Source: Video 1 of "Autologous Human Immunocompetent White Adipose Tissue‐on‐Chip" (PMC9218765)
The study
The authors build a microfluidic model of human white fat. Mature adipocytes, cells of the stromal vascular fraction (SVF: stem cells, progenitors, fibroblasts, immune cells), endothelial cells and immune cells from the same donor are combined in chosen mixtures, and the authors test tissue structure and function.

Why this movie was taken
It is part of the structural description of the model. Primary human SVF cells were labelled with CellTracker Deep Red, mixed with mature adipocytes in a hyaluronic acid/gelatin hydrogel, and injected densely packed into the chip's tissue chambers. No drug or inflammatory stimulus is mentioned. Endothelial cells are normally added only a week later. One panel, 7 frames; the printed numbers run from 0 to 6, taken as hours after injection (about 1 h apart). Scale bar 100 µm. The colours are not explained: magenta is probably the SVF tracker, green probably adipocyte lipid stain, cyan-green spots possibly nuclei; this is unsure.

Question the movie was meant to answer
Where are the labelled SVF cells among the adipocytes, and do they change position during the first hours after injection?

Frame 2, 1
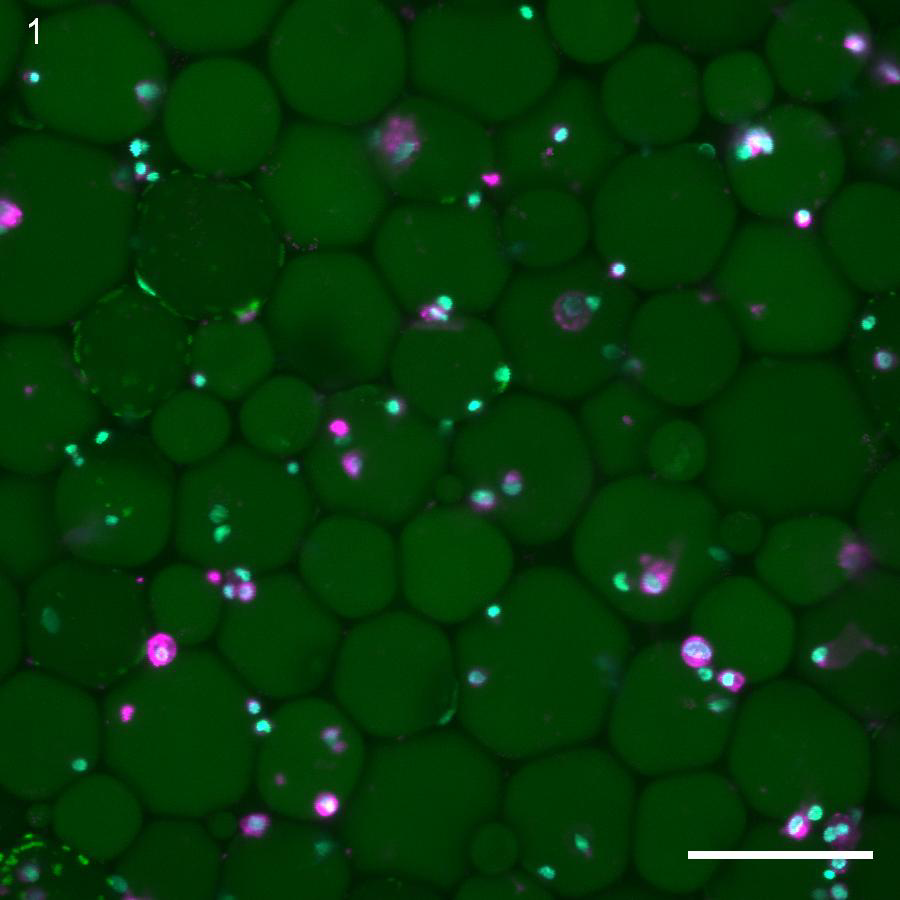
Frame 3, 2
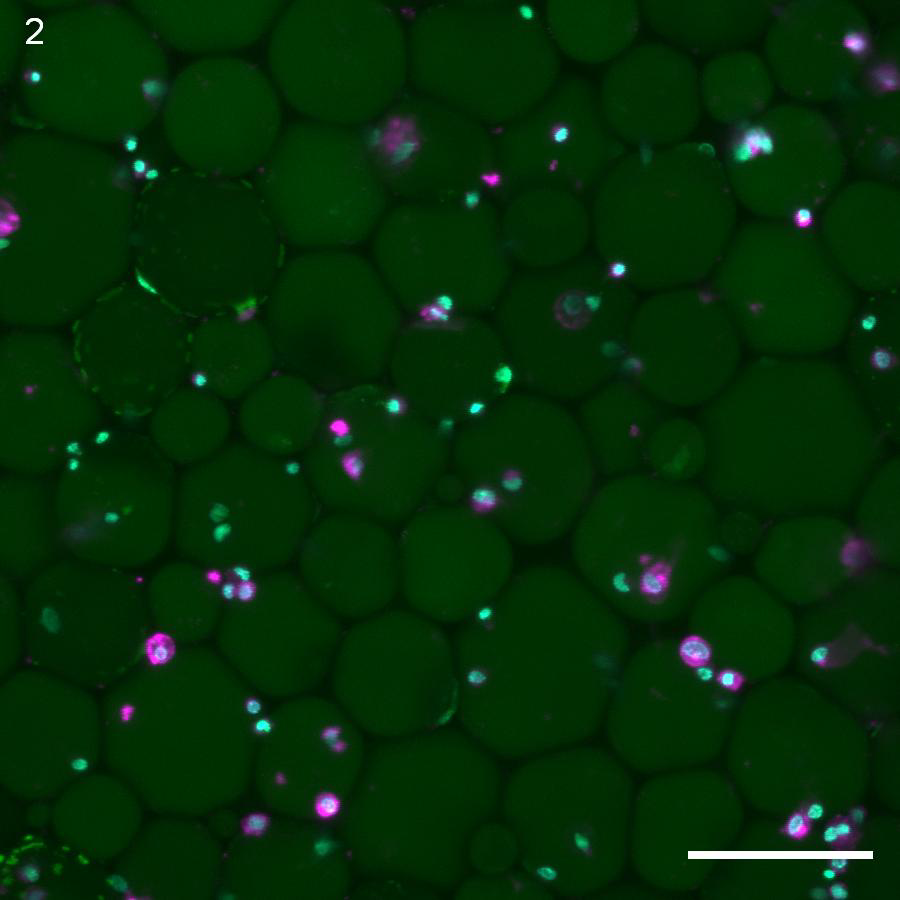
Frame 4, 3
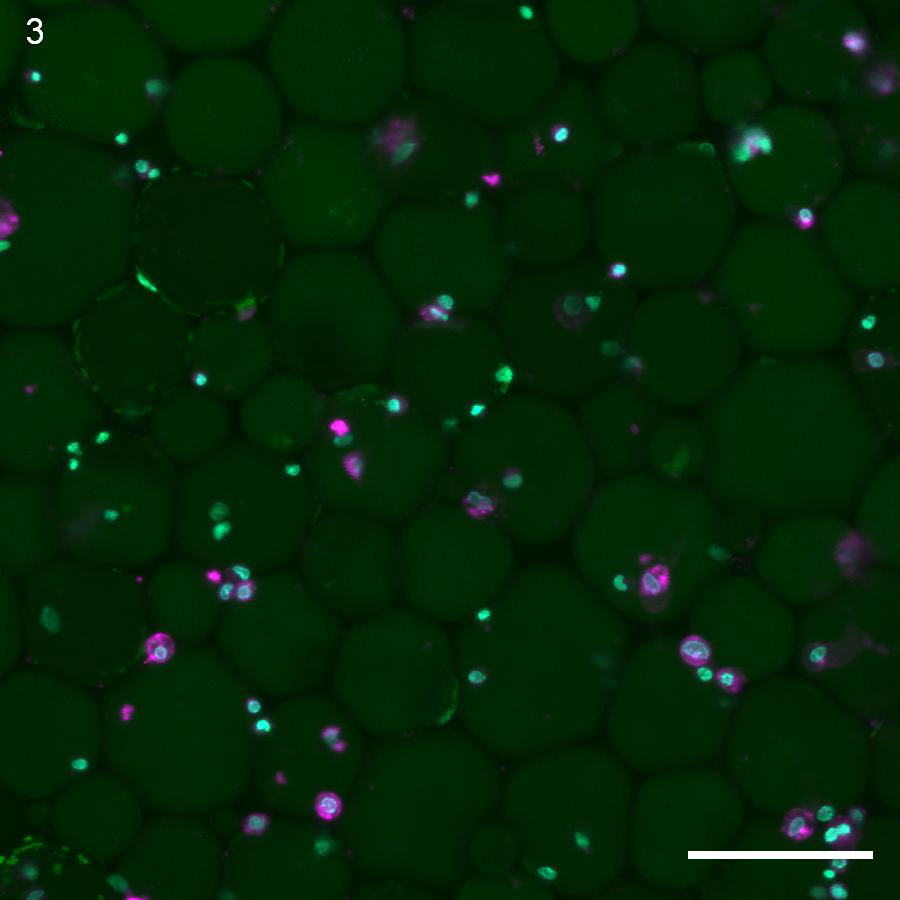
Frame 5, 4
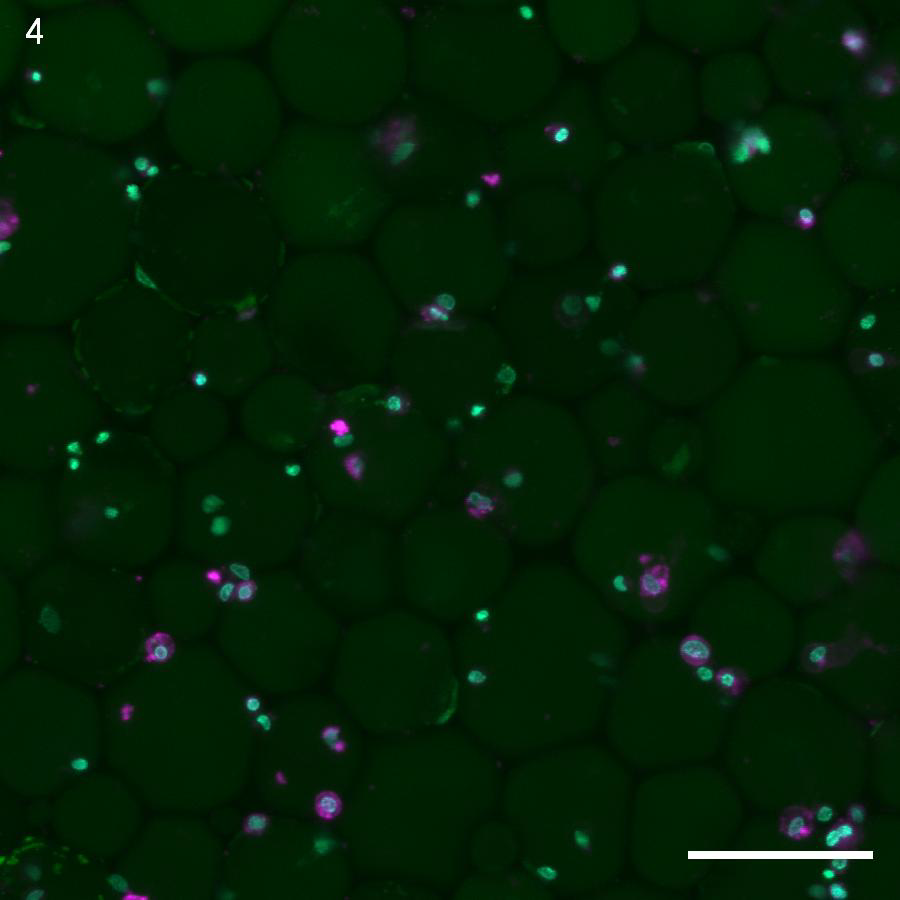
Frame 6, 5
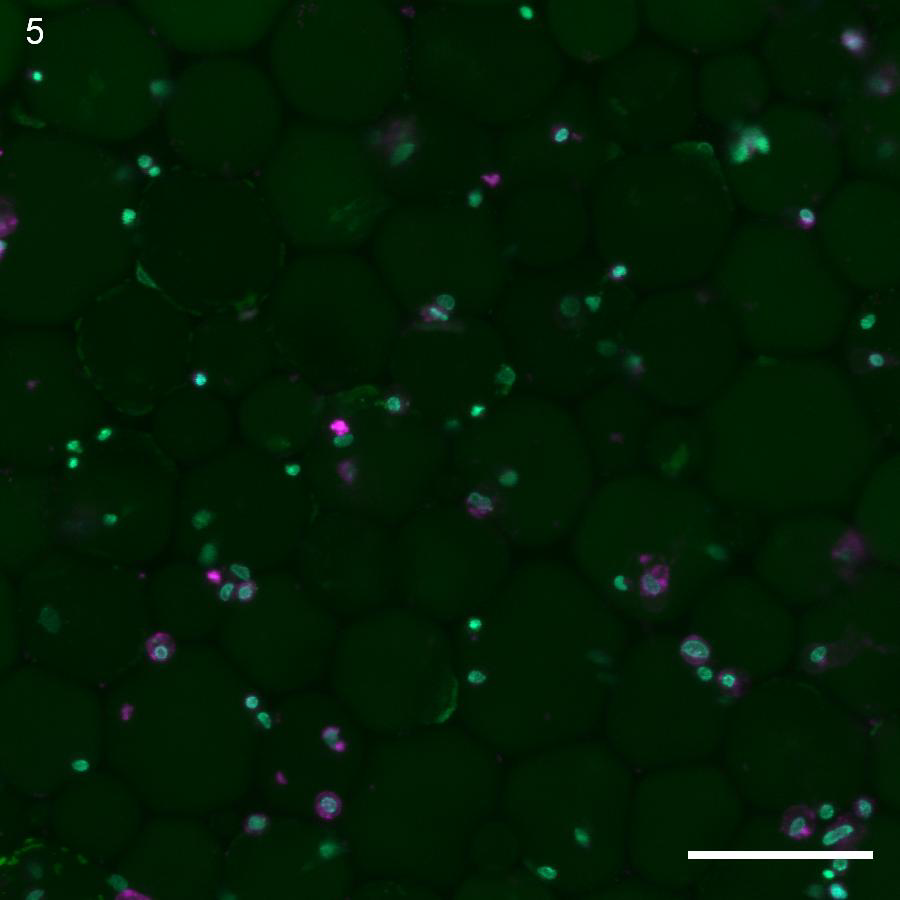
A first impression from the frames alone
Nuclei switch one by one from compact and bright to larger, dim and rim-outlined, while neighbours stay compact. Seen: individual nuclei change within one frame interval at different hours, and the new state persists. Other small nuclei nearby, such as the isolated one left of the central tracker-bright body, remain compact and bright to hour 6. Inference: this looks like two states with an abrupt cell-by-cell transition rather than gradual bleaching. Possible causes are membrane failure with nuclear swelling, chromatin loosening (including release of extracellular traps if some cells are neutrophils), or light injury from a DNA dye. The cells that resist may be a different type, such as lymphocytes, or may be already pyknotic.

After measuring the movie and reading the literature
Four nuclei abruptly swell and fade
In fat tissue packed into a chip, 4 of 59 tracked nuclei swelled and lost more than half of their brightness between two hourly images, perhaps because those cells were dying, but the cause is untested.

The test that would decide the cause cannot be done on this file: there is no viability dye, no unimaged chamber and no z-stack over time. The best substitute came out against me. Loss of cytoplasmic tracker at the switch looked excessive when the nucleus was included (p=0.0005), but not in the ring outside it (9 events, p=0.71). Membrane failure is therefore a guess, not a result.

What is seen is small but clear. Of 59 nuclei followed through all seven hourly frames, four grow 1.55-1.71-fold in area and fall to 0.31-0.44 of their brightness in one interval, then stay so. They are a flattened nucleus on the left adipocyte, an elongated nucleus in the cluster, one at an adipocyte edge and one of the centre pair. Each changes from a filled bright body to a larger, dim, outlined one. A fifth is blurry. Several small nuclei remain compact and bright.

For these four, drift, clipping and simple blur do not suffice. Integrated signal drops to 0.35-0.54 and remains low in wider apertures. Local movement in depth is still possible: one cell shifts and sharpens, and a few neighbours dim in the same hour.

The broad claim does not hold. Looser drop-and-swell events number 13 against 9 drop-and-shrink (p=0.52), and brightness change across nuclei is continuous. Events do not scatter over the movie: ten of thirteen fall between clocks 2 and 4, with none later, a clustering noticed afterwards (p=0.02). In the lower-right cluster, rims emerge gradually as saturated display fades.

Swelling death of a few stressed cells remains the likeliest account of the four, at about 45%. Light or dye injury and handling cannot be separated. Lipid signal falls by about 60%, but bleaching does not prove harm. Extracellular traps are unlikely, since labelled SVF was adherent and two of the four nuclei are not lobed.

The authors use this movie for migration only; Fig 6b shows a still, Fig 3 the timeline, and LDH is plotted only from day 2. The nearest opened paper saw hourly-imaged neurons die with SYTO 13 but not Hoechst, without change in nuclear area. What is left as new is the setting and the abrupt swelling in four nuclei: a minor caution for anyone scoring this movie.

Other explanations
1. Display clipping and bleaching exposing an existing rim. Seen for the lower-right and several tracker-bright nuclei. For the 4 clear nuclei: about 5%, as 0-7% of pixels were clipped and area grew 1.55-1.71-fold.

2. Local focus change, rotation or movement in z. For: cell 33 moves 6.7 px and sharpens; some neighbours change in the same interval. Against: sharpening with a threefold loss of light is not what coming into focus gives; sharpness does not fall in the four (Laplacian rises 0.055->0.057 up to 0.037->0.059). Needs z. About 25%.

3. Living nuclei spreading or relaxing after detachment. For: area up, mean down; cell 2 grows 98->191 over clk2->4 with near-kept total. Against: integrated signal halves in the four, though thin optical sections could hide it. About 20%.

4. Neutrophil extracellular traps. Labelled SVF was adherent and detached by TrypLE, so labelled neutrophils are unlikely; unlabelled carry-over leukocytes are possible. Two of the four nuclei are flattened or elongated, not lobed, and no expelled cloud was identified. About 5%.

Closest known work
Nearest opened: PMC3599614. Neurons imaged hourly for 6 h; SYTO 13 caused acute necrosis within 3 h, Hoechst did not; necrosis described as normal or swollen nuclei with permeable membrane. Same: hourly DNA-dye imaging and cell-by-cell death. Differs: neurons, PI readout, nuclear area unchanged whether or not PI entered, and Hoechst harmless there, which speaks against dye injury if Hoechst was used here. Left as new: only the setting (primary human fat on a chip) and the abrupt area gain in 4 nuclei.

PMC11468280 (opened): Hoechst toxicity at µM doses and UV-A concern; gentle settings harmless. No abrupt swelling in the passages read.

PMC10418979 (opened): stimulated neutrophils, chromatin volume about doubles before NET release. Differs: pure neutrophils, PMA/A23187.

PMC11322923 (not opened, abstract only): drug-induced oncosis with cellular and nuclear swelling.

PMC10282603 (not opened, abstract only): UV drives NETosis.

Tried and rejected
Extra tracker loss as evidence of membrane failure: positive with a whole aperture (p=0.0005), negative outside the nucleus (p=0.71); withdrawn. Excess of swelling over shrinking events: not significant (p=0.52; strong 5 v 1, p=0.22). Two-state population: not found. Global drift: excluded. Clipping: excluded for four nuclei, accepted for many others. Crops in a check were partly misplaced and unused. Other movies as controls: z-stacks. Eight literature searches (35-37 include nine result sheets) gave no report of this in adipose-on-chip or SVF.

